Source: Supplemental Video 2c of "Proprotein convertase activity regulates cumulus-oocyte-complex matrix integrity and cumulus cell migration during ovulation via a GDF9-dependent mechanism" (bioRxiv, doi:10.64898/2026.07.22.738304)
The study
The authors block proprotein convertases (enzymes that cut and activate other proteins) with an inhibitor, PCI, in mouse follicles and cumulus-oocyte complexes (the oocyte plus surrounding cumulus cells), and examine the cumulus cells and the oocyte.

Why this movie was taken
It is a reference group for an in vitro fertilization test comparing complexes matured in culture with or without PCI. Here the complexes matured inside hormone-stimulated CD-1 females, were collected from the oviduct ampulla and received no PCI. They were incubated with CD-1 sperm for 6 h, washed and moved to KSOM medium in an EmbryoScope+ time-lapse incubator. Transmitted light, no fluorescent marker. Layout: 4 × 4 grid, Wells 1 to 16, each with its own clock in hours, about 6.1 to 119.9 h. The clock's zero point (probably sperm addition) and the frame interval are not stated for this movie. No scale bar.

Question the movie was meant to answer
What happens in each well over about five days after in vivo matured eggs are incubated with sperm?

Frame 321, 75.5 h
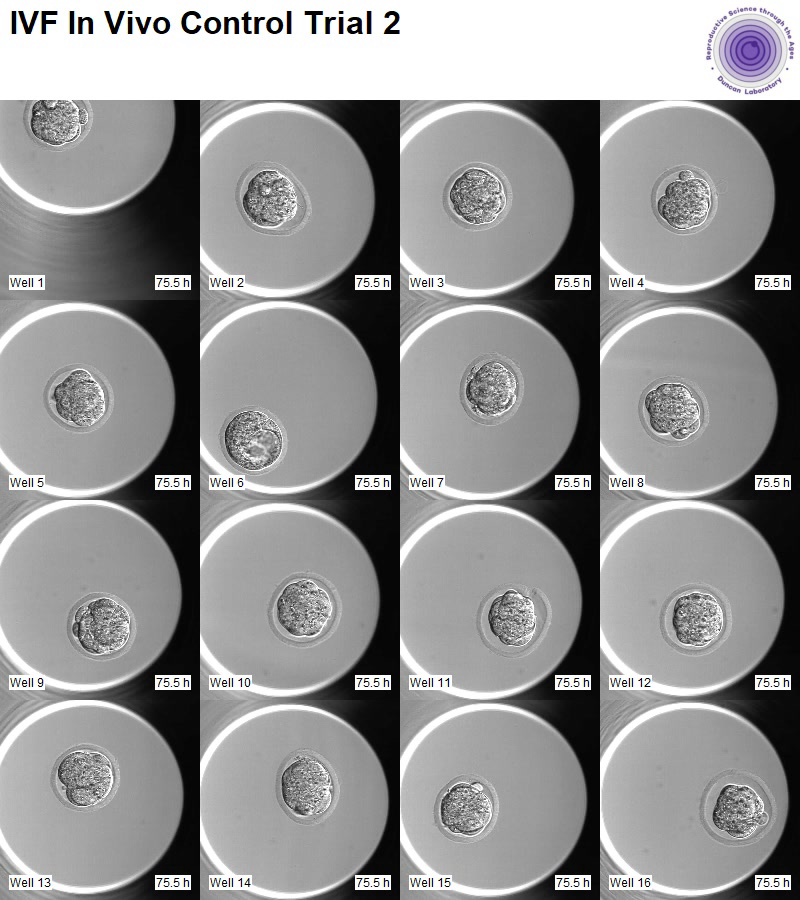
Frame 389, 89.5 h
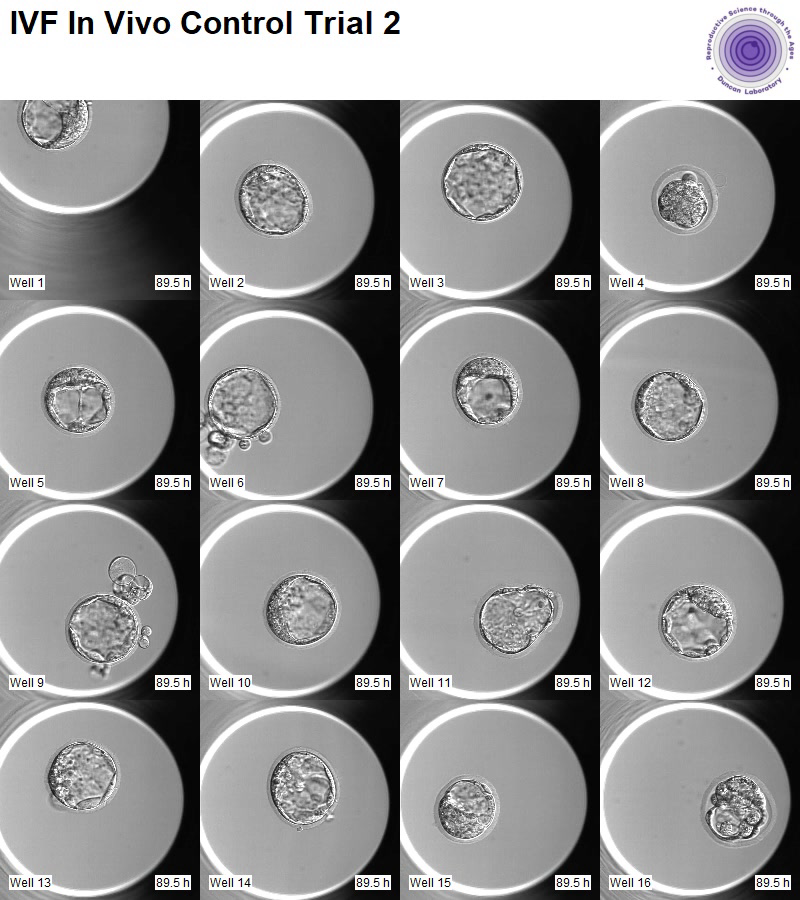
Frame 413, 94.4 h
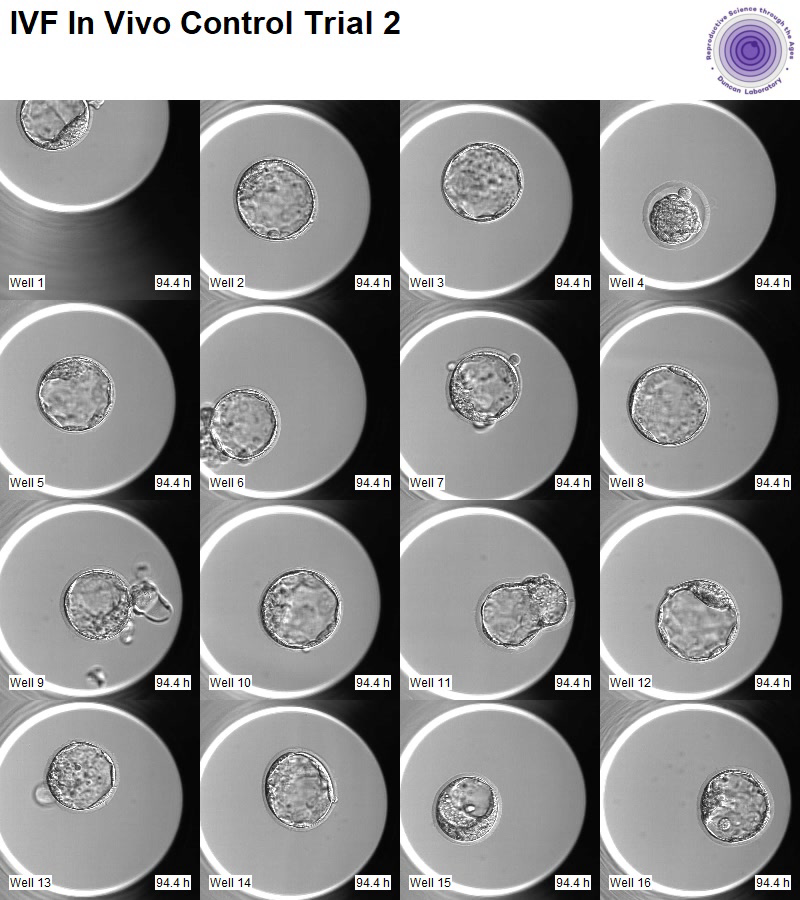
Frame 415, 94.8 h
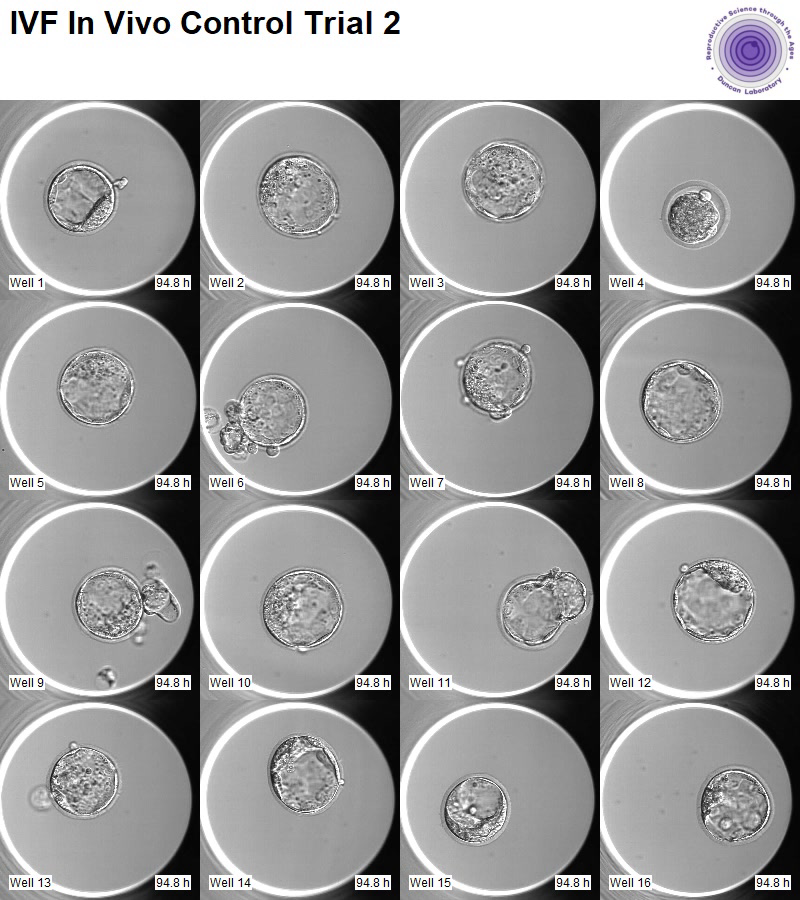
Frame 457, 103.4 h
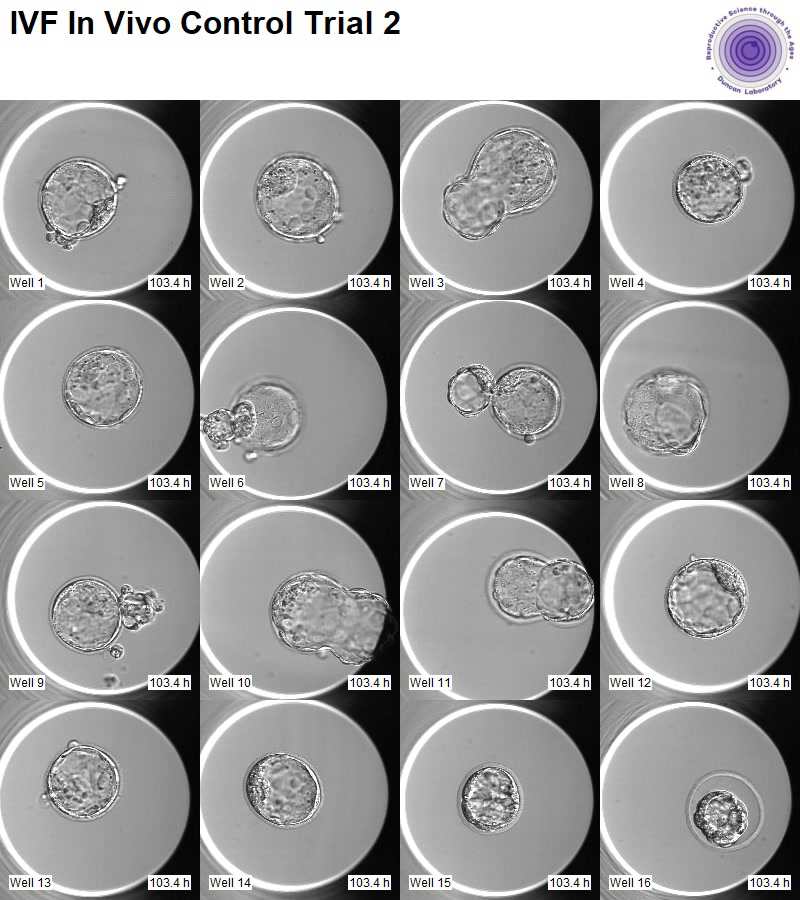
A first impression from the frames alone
A thin straight strand or septum spans the blastocoel for at least an hour. At 88.3 and 89.5 h a single thin straight line crosses the clear cavity from the dense cap to the far wall, at nearly the same place in both frames. By 91.6 h the cavity is larger and the line is gone. The notes do not mention it. Other work describes cellular projections that cross the blastocoel between inner cell mass and mural trophectoderm, and also describes small cavities that merge into one. This could be either a traversing projection under tension or an edge-on septum between two fluid pockets, lost as the cavity widens. Choosing between them is inference. If it is a septum, it captures the last step of lumen merging in an embryo whose first cleavage was disordered.

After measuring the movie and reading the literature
A string across the young blastocyst forms, then vanishes
In one mouse embryo, where two fluid pockets had flanked a wedge of tissue, a thin straight string was left joining the inner cell cap to the far wall of the new cavity; it faded over about three hours and disappeared between two frames 12 minutes apart.

What cannot be settled here comes first: the movie gives one focal plane and no marker, so strand versus edge-on sheet, tension and breakage stay inferences.

The line in Well 5 is real. Frame by frame it stands out from 378-379 (about 87.3 h) to 394 (about 90.5 h) and is gone at 395: about 3.3 h, longer than first reported. A path-following ridge test gives 20-37 per row while it is present from 380, and 8-10 afterwards. Before 380 texture hides it from that test, so its onset is judged by eye. It is straight to about a pixel and joins the cap to the opposite wall.

At 375-377 two fluid pockets flank a wedge of tissue; the line then stands at that wedge as a single cavity opens. It lengthens from roughly 13 to 30 px by eye. A bead shifts along it toward the cap at 390-392. Its contrast falls, mostly in one step, and it vanishes within one 12-minute interval. Afterwards the wall that it met lies about 5-7 px further out, while the embryo's outer edge moves 1-3 px, and general sharpness does not drop. This favours a stretched bridge that let go over a change of focus, but the embryo had shifted one frame earlier and local tilt is possible.

Repeats are few. A full-span strand appears in 1 of 16 wells here, with partial or branched lines in Wells 14 and 1. In the PCI movie 1 of 6 sampled wells has one: Well 7, where a pointed mural cell carries a hair-thin line, still straight after a collapse. The ridge score did not confirm it. The in vitro control movie has 0 of 6. Of six embryos with visible pockets or a partition, only two gave a strand. So pocket merging may leave a string but usually leaves none in the imaged plane. Nothing can be said about PCI.

The paper does not mention it; the one figure on this experiment shows stage counts and two fixed blastocysts. The structure is known. Cytoplasmic strings between inner cell mass and mural trophectoderm are common in human time-lapse, carry moving vesicles and are thought to be drawn out during cavitation, though their growth was not seen. Mouse traversing filopodia were described in 2004, known here through later papers. Pocket coalescence is also described.

What is left as new is small: one mouse string followed from the pocket stage to its loss. Membrane-labelled 3D imaging at first cavitation would decide strand versus septum.

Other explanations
1. Edge-on septum between two pockets throughout, lost by rupture: about 18%. For: two pockets at 375-377. Against: late hair-thin, low-contrast line with a one-sided bead. Two membranes edge-on at one pixel are not excluded. A septum that thins into a strand is part of the best explanation.
2. Trophectoderm border on the near or far surface: about 5%. Against: it ends in the cap and the in-focus wall peak and vanishes alone.
3. The strand is real but moved out of focus at 394-395: about 30% for the ending. For: embryo shift at 393-394; fading could be defocus. Against: no drop in sharpness of the rim and outward movement of the wall. Local tilt is not excluded.
4. Compression or display artefact: under 1%; 16 consecutive frames, moving with the embryo.

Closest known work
Nearest opened: PMC10366360 (passages). Human time-lapse; strings between ICM and mural TE in 81% of blastocysts, 20% branching, vesicle-like bodies moving both ways. It infers that strings arise in compaction or early cavitation and are elongated by blastulation, but did not see their growth. Same: place, thinness, moving bead, timing. Left as new: one mouse embryo filmed from pocket stage to loss.
PMC9366165 (passages): strings predict human pregnancy; summarises Salas-Vidal and Lomeli 2004, long thin actin-containing filopodia crossing the mouse blastocoel from mural TE to ICM. That 2004 paper and Ebner 2020 (strings and collapse) were not opened and are known only through these citations.
PMC6912163 (passages): mouse microlumens coalesce over 2-3 h; no persistent strand in the passages read.
PMC10656516, PMC8445475 (abstract openings only): physics of microlumens and coarsening.

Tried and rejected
Ridge scoring of 2b Well 7 did not separate its strand from texture. Ridge scoring of Well 5 before 380 is swamped by texture. Pocket cases with no thin strand: main Well 7 (pockets merged by 349-353, curved boundary later), main Well 15 (two bubbles at about 383), 2a Well 11 (partition at 376-380, then collapse; blurred lines later), 2b Well 5 (broad septum). 2a Well 5 lines read as trophectoderm edges. A denser recheck of ten wells cut off Wells 2, 3, 4 and 8 by bad cropping and is not evidence for those four; Wells 10, 11, 12, 13, 15 and 16 showed no full-span strand in the frames shown. The link to disordered first cleavage was not tested.

